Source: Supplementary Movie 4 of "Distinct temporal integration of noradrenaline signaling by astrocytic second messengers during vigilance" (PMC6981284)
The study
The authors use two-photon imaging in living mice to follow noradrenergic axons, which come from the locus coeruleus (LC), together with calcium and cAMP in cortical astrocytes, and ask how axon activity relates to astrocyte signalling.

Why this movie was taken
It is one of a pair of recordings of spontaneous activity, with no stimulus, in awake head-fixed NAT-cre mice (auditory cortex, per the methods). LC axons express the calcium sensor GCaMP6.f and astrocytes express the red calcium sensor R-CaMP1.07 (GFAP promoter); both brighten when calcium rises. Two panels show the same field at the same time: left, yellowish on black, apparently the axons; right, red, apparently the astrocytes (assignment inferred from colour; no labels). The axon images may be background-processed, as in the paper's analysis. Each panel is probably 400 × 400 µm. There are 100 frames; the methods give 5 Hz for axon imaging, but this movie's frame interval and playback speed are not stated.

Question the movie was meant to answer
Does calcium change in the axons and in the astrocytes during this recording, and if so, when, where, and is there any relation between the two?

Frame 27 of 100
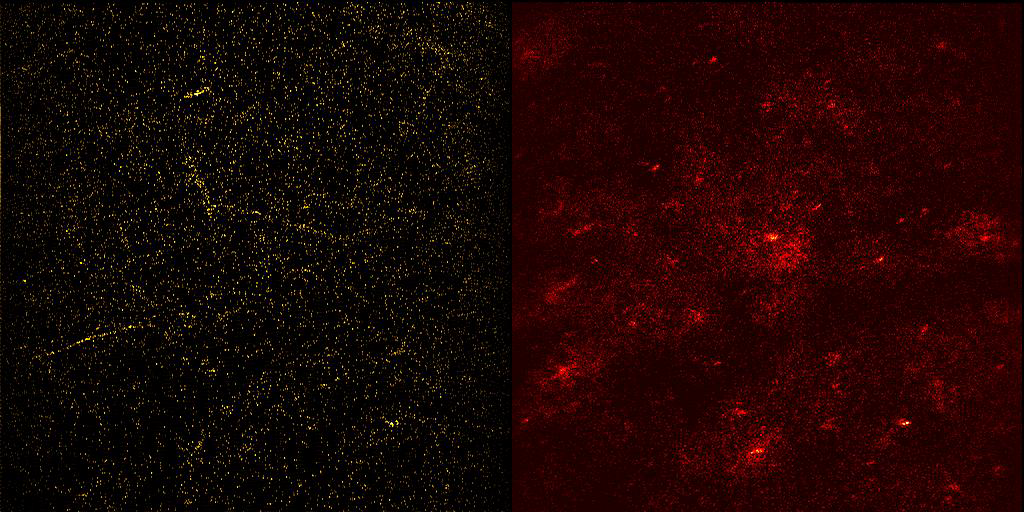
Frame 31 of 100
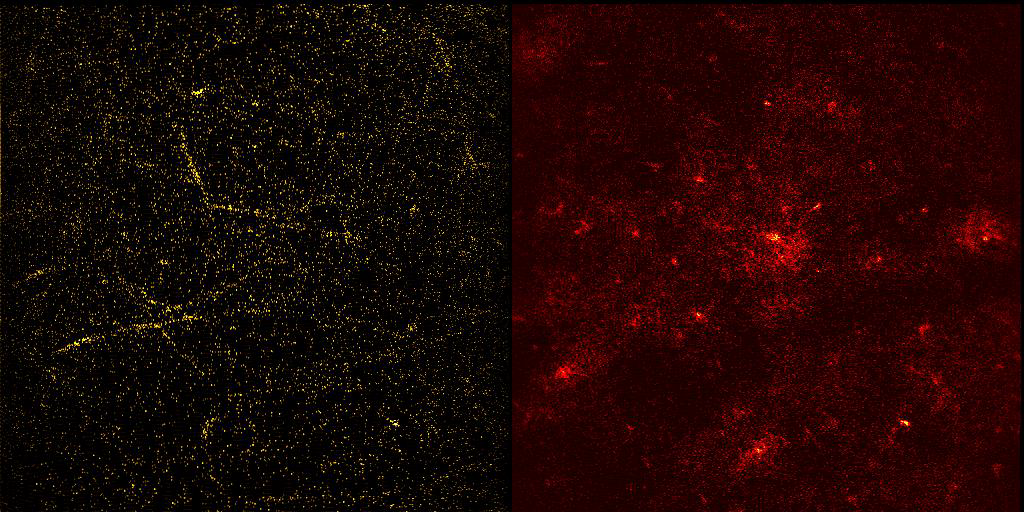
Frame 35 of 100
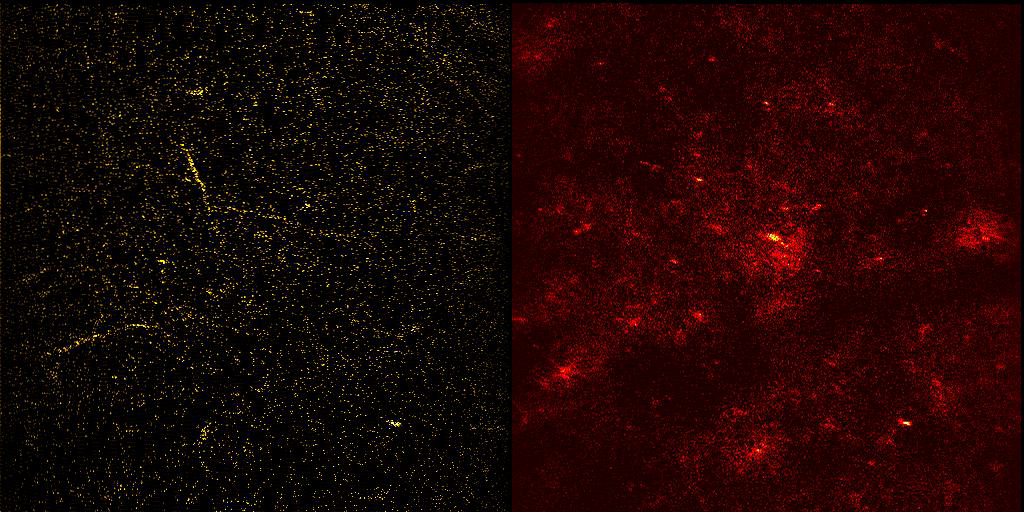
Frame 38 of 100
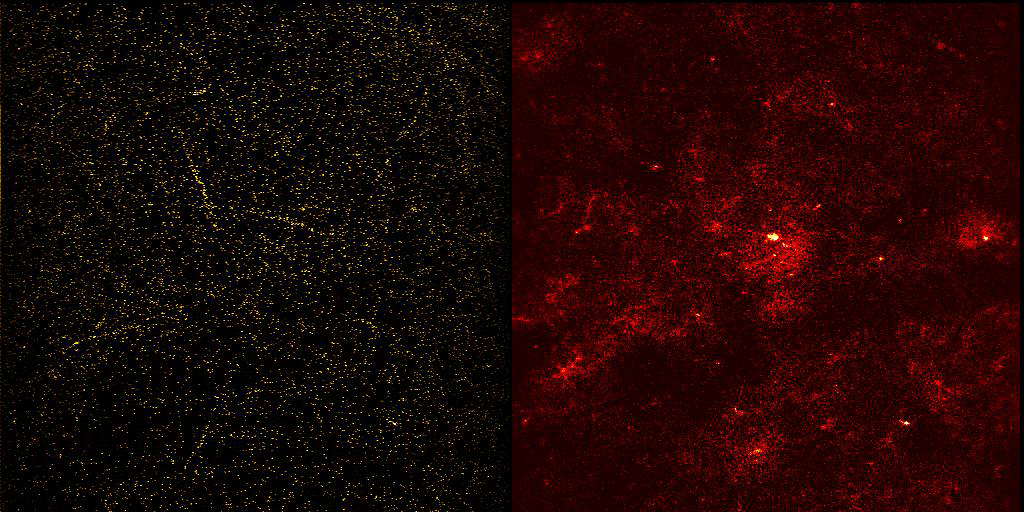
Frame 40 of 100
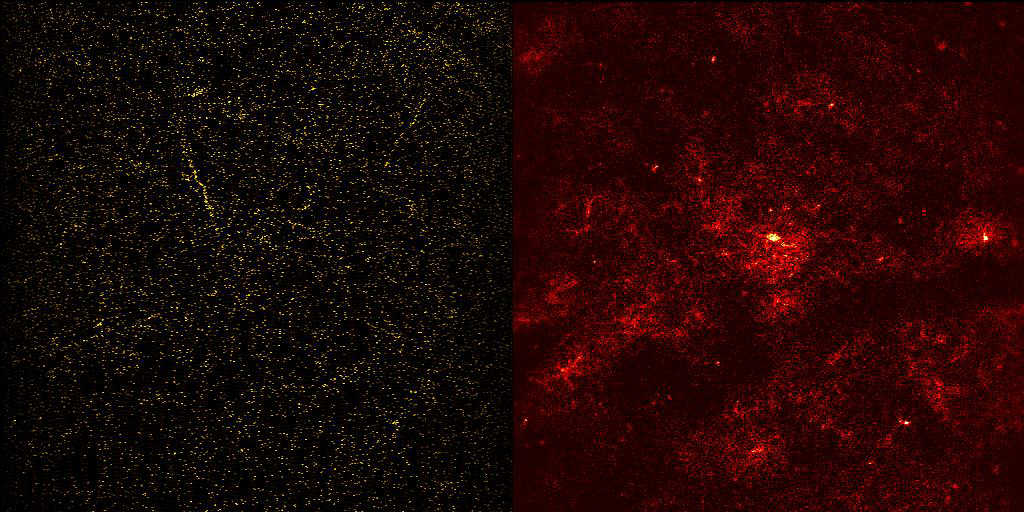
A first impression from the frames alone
Diffuse fine-process calcium comes first, compact bright structures later. Seen: from frames 23 to 32 the bushy territory of the central astrocyte thickens, while its central spot becomes intensely bright only at about frames 34-38. Across the field the early signal (to about frame 40) is mostly diffuse. Compact spots and branches stand out at about frames 43-63, and some hold while the diffuse band around them thins. Inference: calcium may integrate from fine processes toward somata, thick branches or endfeet. Inward propagation is reported in other work on astrocytes, but here it would span several cells during spontaneous activity. Motion before frame 46 and display saturation of the spot weaken the case.

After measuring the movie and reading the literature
Haze does not reliably lead compact structures
In one spontaneous astrocyte calcium event, compact bright structures and the haze around them reached half of their own rise together on average, so the impression of haze first reflects a brief focus loss plus small patches that switch on at different times, early about as often as late.

What cannot be tested comes first. This is one event in one field, with no structural marker, and neither movie opened can repeat the measurement: Movie 5 is the same field but quiet, Movie 1 rises too fast.

Astrocyte calcium rises from about frame 23, peaks near 49-55 and fades. The first reader saw haze first and compact structures later. The change in appearance is real: the fine pattern seen at the peak is nearly absent at frame 33 and emerges by 48. Four noted spots do switch on late.

As a rule, however, haze does not lead. Compact structures were located in Movie 5, blind to this event, and 224 were compared with equal-sized diffuse discs nearby. Half-rise differs by 0.06 frame (CI -0.79 to 1.42), and planted delays of 2 and 4 frames are recovered. One of four putative somata lags; three do not. Long lags and long leads are equally common in compact and diffuse discs.

Several raw measurements did favour the reader. Compact structures were relatively dim at frames 23-38, and their 20% point came about 1-2 frames late. During frames 22-38, though, static puncta in inactive tissue lost up to about half their contrast. Correcting for this brings the early deficit to -0.006 of the rise (CI -0.040 to 0.034, frames 29-38) and the foot delay to a CI spanning zero. The correction assumes active and inactive structures blur alike.

Focus loss is not the whole story. A simulated event with shared local timing and the measured defocus regained the peak pattern by frame 39, far sooner than the movie. The likely remainder is real asynchrony among small patches, leading and lagging irrespective of compactness. Its cause is untested. The steeper rise of compact structures also survives correction (-1.64 frames, CI -2.76 to -0.80), as does the lag of soma R.

The source paper reports soma and process time courses as similar under stimulation (Supplementary Fig. 12), and gives no onset order for this movie; Figs 4 and 5 and Supplementary Figs 5 and 6 do not address it. Inward propagation is published for cortex and hippocampus; the nearest cortical study also finds faster somatic rise, and the hippocampal one notes local activity that is not propagation. This movie neither refutes those results nor adds a case of a delay. The claimed order is best scored as an artefact; the patchiness beneath it is ordinary.

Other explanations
1. Inward spread from fine processes (about 15% as an average rule in this event). For: raw early deficit and later foot, steeper rise, 1 of 4 somata; known elsewhere. Against: half-rise difference near 0 with planted-delay power, 3 of 4 somata do not lag, deficit and foot delay vanish with focus correction.
2. A separate late class such as endfeet (about 15%). For: four sharp late spots, some ring-shaped or near the dark band. Against: picked for lateness; tails equal diffuse discs; no vessel label, so not tested directly.
3. Focus loss and display alone, all parts in step (about 5%). For: focus dip. Against: simulation fails.
4. Saturation alone (under 5%). Decoding the colour table leaves half-rise unchanged.
5. Lateral drift (under 3%): at most 0.3 px; fast within-frame motion is not excluded.

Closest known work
Nearest: PMC11649242 (opened), mouse somatosensory cortex: arborization 11.1 s before soma 13.2 s after stimulus onset, with faster somatic rise (3.5 vs 5.7 s). The steeper rise of compact structures here matches in direction; the delay does not appear.
PMC11089000 (opened), hippocampus: inward spread from gliapil to soma, arousal-gated and evoked by LC stimulation; it also notes some somata without delay and much local activity that is not propagation, which fits this movie.
PMC10278990 (opened), cortex during locomotion: distal processes first, then soma.
PMC7758506 (opened): heterogeneous onsets across astrocyte compartments.
PMC5524333 (opened): slow global rises in somata and processes of awake cortex; no order in passages read.
Left as new: nothing established.

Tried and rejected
Rings around hand-picked spots: large lags, but chosen for lateness. Blobs versus annuli: lag equalled by random points, reversed by early selection. Pixel half-rise by contrast bin: 43-45 in every bin, but smoothing mixes compartments. Structures selected by activity, baseline or Movie 5: half-rise CIs all span 0. Focus correction from inactive puncta: removes the early deficit and foot delay, not the steeper rise. Simulation of focus loss with shared timing: failed to match, so my earlier wording that focus and display explain most of the impression is withdrawn. Compact/surround ratio at frames 25-33 is unstable.

